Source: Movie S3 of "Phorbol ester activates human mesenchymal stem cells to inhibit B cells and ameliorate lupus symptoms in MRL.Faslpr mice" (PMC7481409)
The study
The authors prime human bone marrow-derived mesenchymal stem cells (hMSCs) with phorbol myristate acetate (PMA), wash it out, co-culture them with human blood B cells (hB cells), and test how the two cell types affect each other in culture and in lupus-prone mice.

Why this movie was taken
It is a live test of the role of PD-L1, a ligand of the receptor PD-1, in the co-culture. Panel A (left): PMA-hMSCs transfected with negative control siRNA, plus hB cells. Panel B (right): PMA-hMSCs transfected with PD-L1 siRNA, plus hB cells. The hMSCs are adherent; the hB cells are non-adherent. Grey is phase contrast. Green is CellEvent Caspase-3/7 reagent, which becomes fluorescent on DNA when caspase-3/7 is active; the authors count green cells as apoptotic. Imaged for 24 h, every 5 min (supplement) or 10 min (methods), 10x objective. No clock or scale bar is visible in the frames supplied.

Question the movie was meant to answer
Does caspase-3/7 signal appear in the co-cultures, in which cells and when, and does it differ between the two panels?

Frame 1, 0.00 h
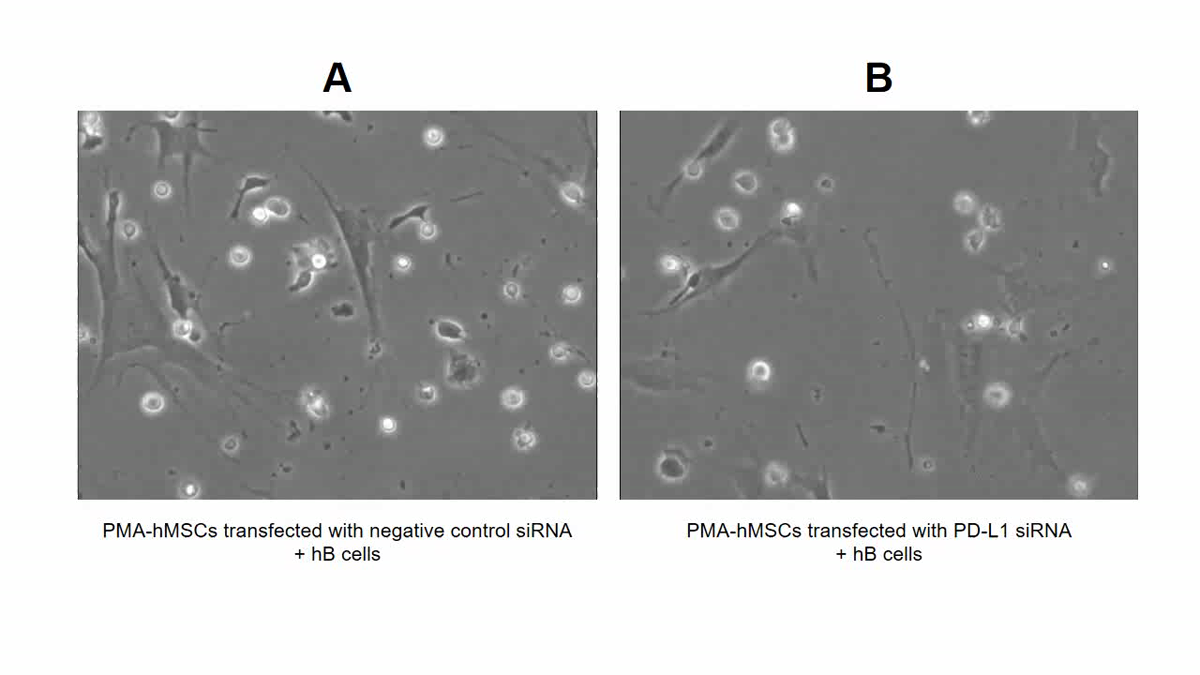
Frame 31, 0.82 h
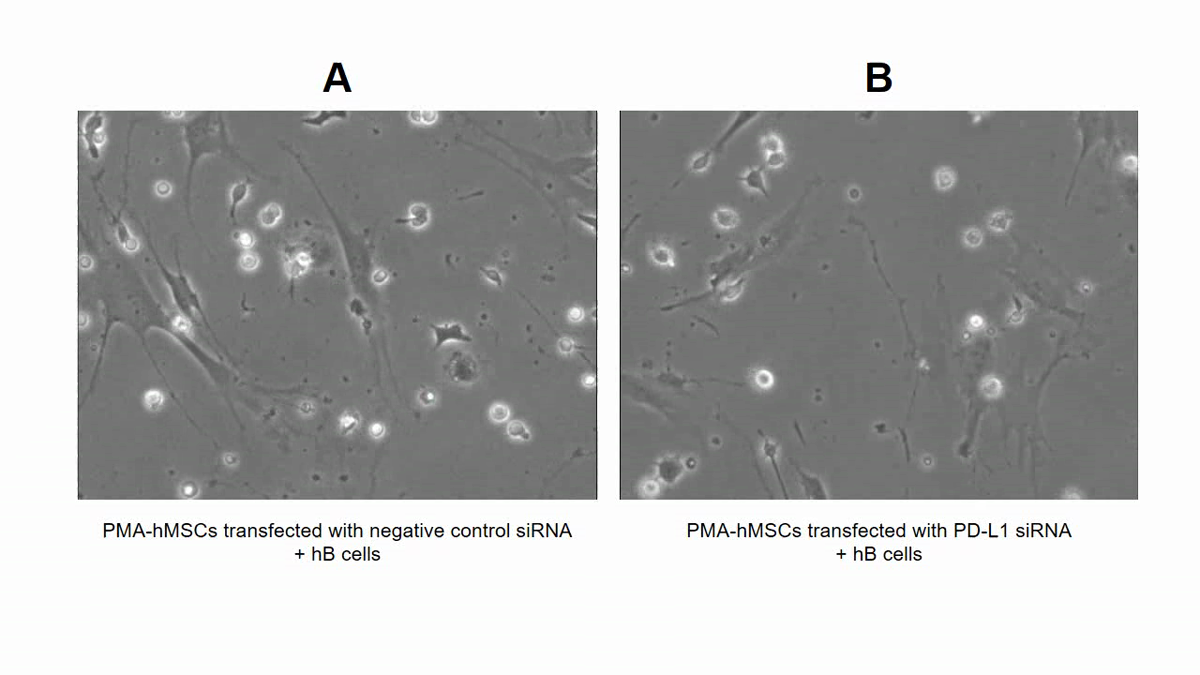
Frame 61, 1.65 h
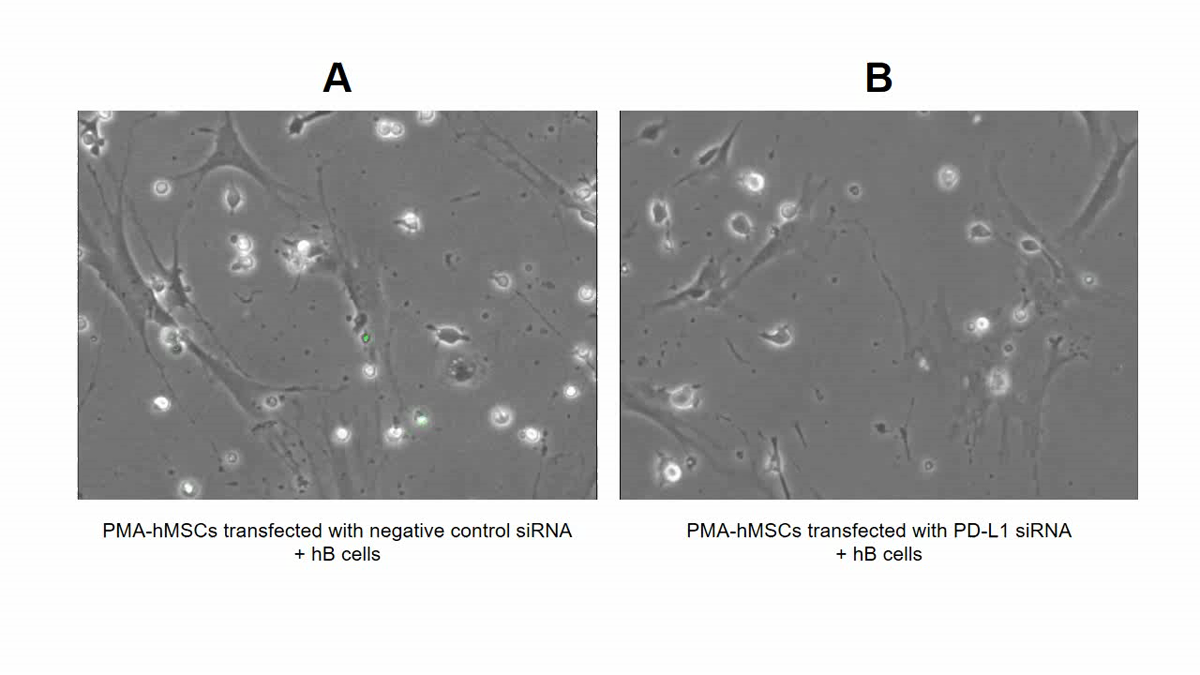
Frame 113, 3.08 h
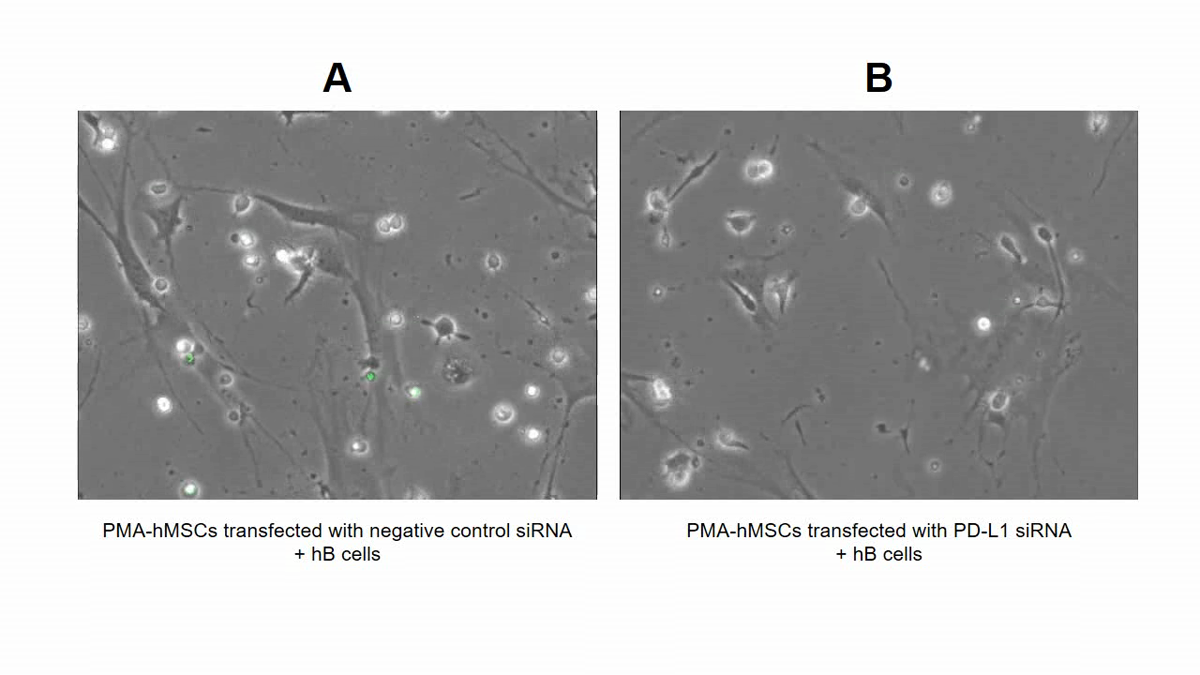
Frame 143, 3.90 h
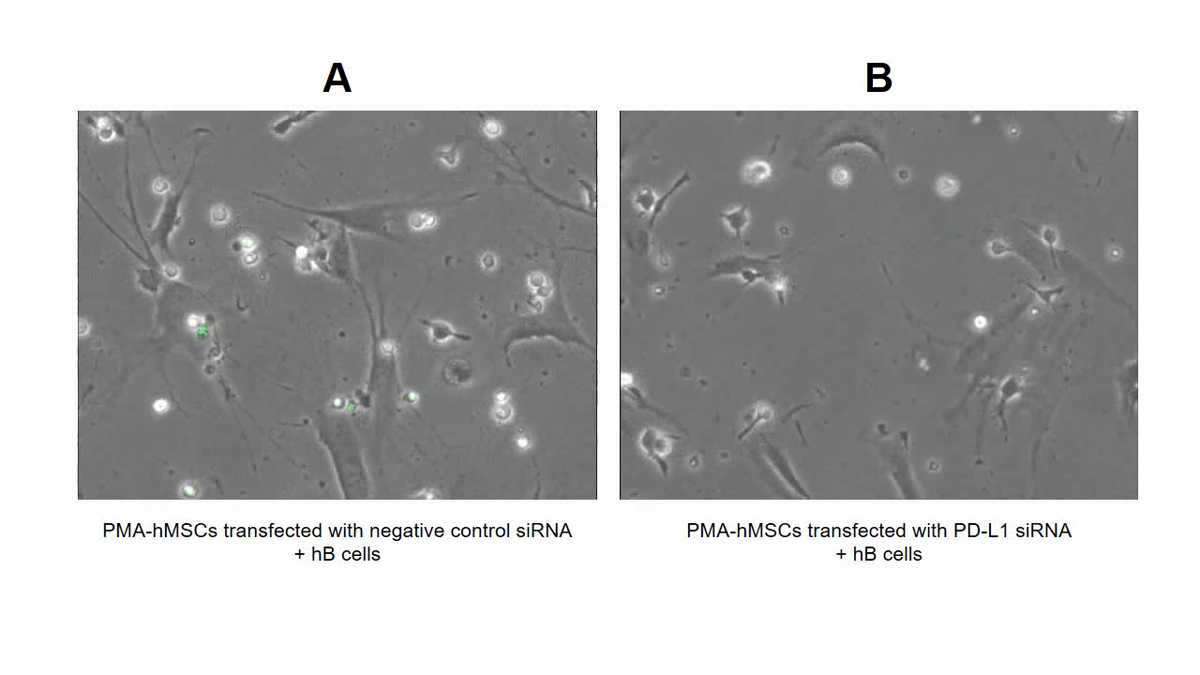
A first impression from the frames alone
Cells that turn caspase-positive are mostly ones already compact, refractile and nearly static hours earlier; motile, shape-changing cells mostly stay negative. In the control, the bottom-edge cell, the lower-left cell, the left-pair cell and the right-hand pair sit almost still as bright round bodies before they turn positive. Cells that slide along hMSCs, elongate and re-round mostly remain unlabelled. The only convincing positive in the PD-L1 siRNA dish appears to be one bright body followable on the right-hand side from near the start, about 20 h before its signal. Inference: low motility and compactness may mark a resting, survival-signal-deprived or pre-damaged subset that dies, while activated motile cells survive. The control seems to start with more such bodies, so starting composition could explain much of the difference between dishes without PD-L1. The notes raise unequal cell number but not unequal cell state.

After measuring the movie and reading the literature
Bright compact B cells: an unreliable sign of death
In the control dish bright, compact B cells were more likely to show the death-enzyme signal later, but two of the key examples became compact only during the movie, and most cells caught turning compact did not go on to show the signal while followed, so the look is neither a fixed starting group nor a reliable sign of death.

The first reader proposed that B cells showing caspase signal were already compact, bright and still hours earlier, and that the control dish simply started with more of them.

The test that most limits any such claim came out against it. Searching all tracks for cells that turn from dim to compact gave 7 in the control and 4 in the PD-L1 siRNA dish. Two control cells went on to signal, the second followed by eye after its track ended. One more is in a cluster where identity is lost. The other four control cells and all four in the PD-L1 siRNA dish did not signal while followed, and all four of the latter lost the bright core again. Compactness is therefore often reversible, and only 2 of 10 interpretable events ended in signal. Follow-up of the negatives is short, a few hours for most.

There is still an association. In the control, 14 of 16 usable onsets came from brighter cells at a loose cutoff (rate ratio 10.9, interval 4.0-68), but 5 of 16 at a strict one, which is not distinguishable from chance. For motility, only the fastest movers differ (2 of 16 events); cells below and above median movement do not. Only 17 of 62 flagged onsets had an hour of usable history.

The named examples are mixed. The lower-left cell is a wide ring that condenses at 0.8 h and signals at 6.5 h; the top-left cell condenses at 4.0 h and signals at 13.5 h. The bottom-edge cell and the bright cell in the PD-L1 siRNA dish are compact from the first frame, but the latter ranges over 130 px. The left-pair signal is on a dark body, and the larger right-hand cell is not compact. White phase pixels may hide early green: saturation ended just before onset in three of five cells, including the lower-left one, so that lag is uncertain.

Mechanism is untested. Early apoptotic shrinkage is known in B-cell lines, and a B-cell tracking study found dying cells shrink but move faster than dividing ones. The composition worry stands as a worry: 7 against 3 bright cores at the start, with a rate difference between dishes at loose but not strict cutoffs. One field per dish cannot decide it. The paper's replicate counts and flow cytometry (Figure 5D-F) do not rest on this field alone, and the parts of the paper and supplement read do not discuss prior shape or movement.

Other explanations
1. Pre-existing resting or damaged subset whose unequal starting number explains the panel difference (about 25%). For: 7 against 3 bright cores in the first image, 113 against 42 compact cell-hours; two cells compact and one bright from frame 1 turn green; at >=235 the dishes do not differ (5/43 h against 1/24 h, p=0.31). Against: in-view condensation in two named cells; at >=215, 14/85 h against 1/52 h (p=0.008). Fewer compact cells in B later could be a consequence of knockdown.
2. Detection and tracking bias (about 20%): still cells are easier to trace back. For: 17 of 62 onsets usable. Rates per cell-hour reduce but do not remove this.
3. Overlay masking (about 10% as main cause of the lag): white phase pixels can hide green. It is a real concern for 3 of 5 cells: saturation ended only 0.05-0.3 h before onset in lower-left, bottom-edge and centre cells, so their onset, including the 5.7 h lag, may be late. It is less likely for top-left (1.3 h gap) and the B body (1.65 h gap).
4. Focus: B slightly softer (LoG about 14 against 15.5), which could lower its bright-core count.
5. Passive transport by hMSCs or fluid contaminates motility scores.

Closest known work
Nearest: PMC3880260 (opened, passages): 44 B-lymphocyte founders and 631 progeny tracked; area gradient predicts fate, dying cells mostly shrink, and cells fated to die moved FASTER than those fated to divide. Same: size change ahead of death in B cells. Differs: proliferating lineages, compared with dividing not surviving cells, no caspase reporter, no stroma; motility direction opposite.
PMC3901126 (opened, passages): shrinkage within 1 h and caspase-3 after >=2 h in staurosporine-treated WEHI-231 B lymphoma cells; Fas ligation shrinks SKW6.4 cells. Differs: cell lines, population averages, short lag.
PMC10563152 (opened, passages): label-free apoptotic bodies reveal death that Annexin-V misses. Differs: nanowell assay.
PMC9359995 (abstract only): chromatin compaction precedes caspase-3 in neurons.
Left as new: only the long apparent lag in two human B cells on hMSCs.

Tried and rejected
Whole-image registration contradicted by fixed debris. Green tracks fragment. Automatic following jumped to neighbours for the right-hand pair and mid cell, so those rest on montages. Checks gave no result; rerun as 29. Panel difference by brightness cutoff was inconsistent (p=0.008, 0.06, 0.31, 0.25). My first version said compactness looked like an early stage of dying (60%); the condensation test went against that and it was narrowed. Not possible here: membrane-integrity dye, volume, replicate fields, hB cells alone.

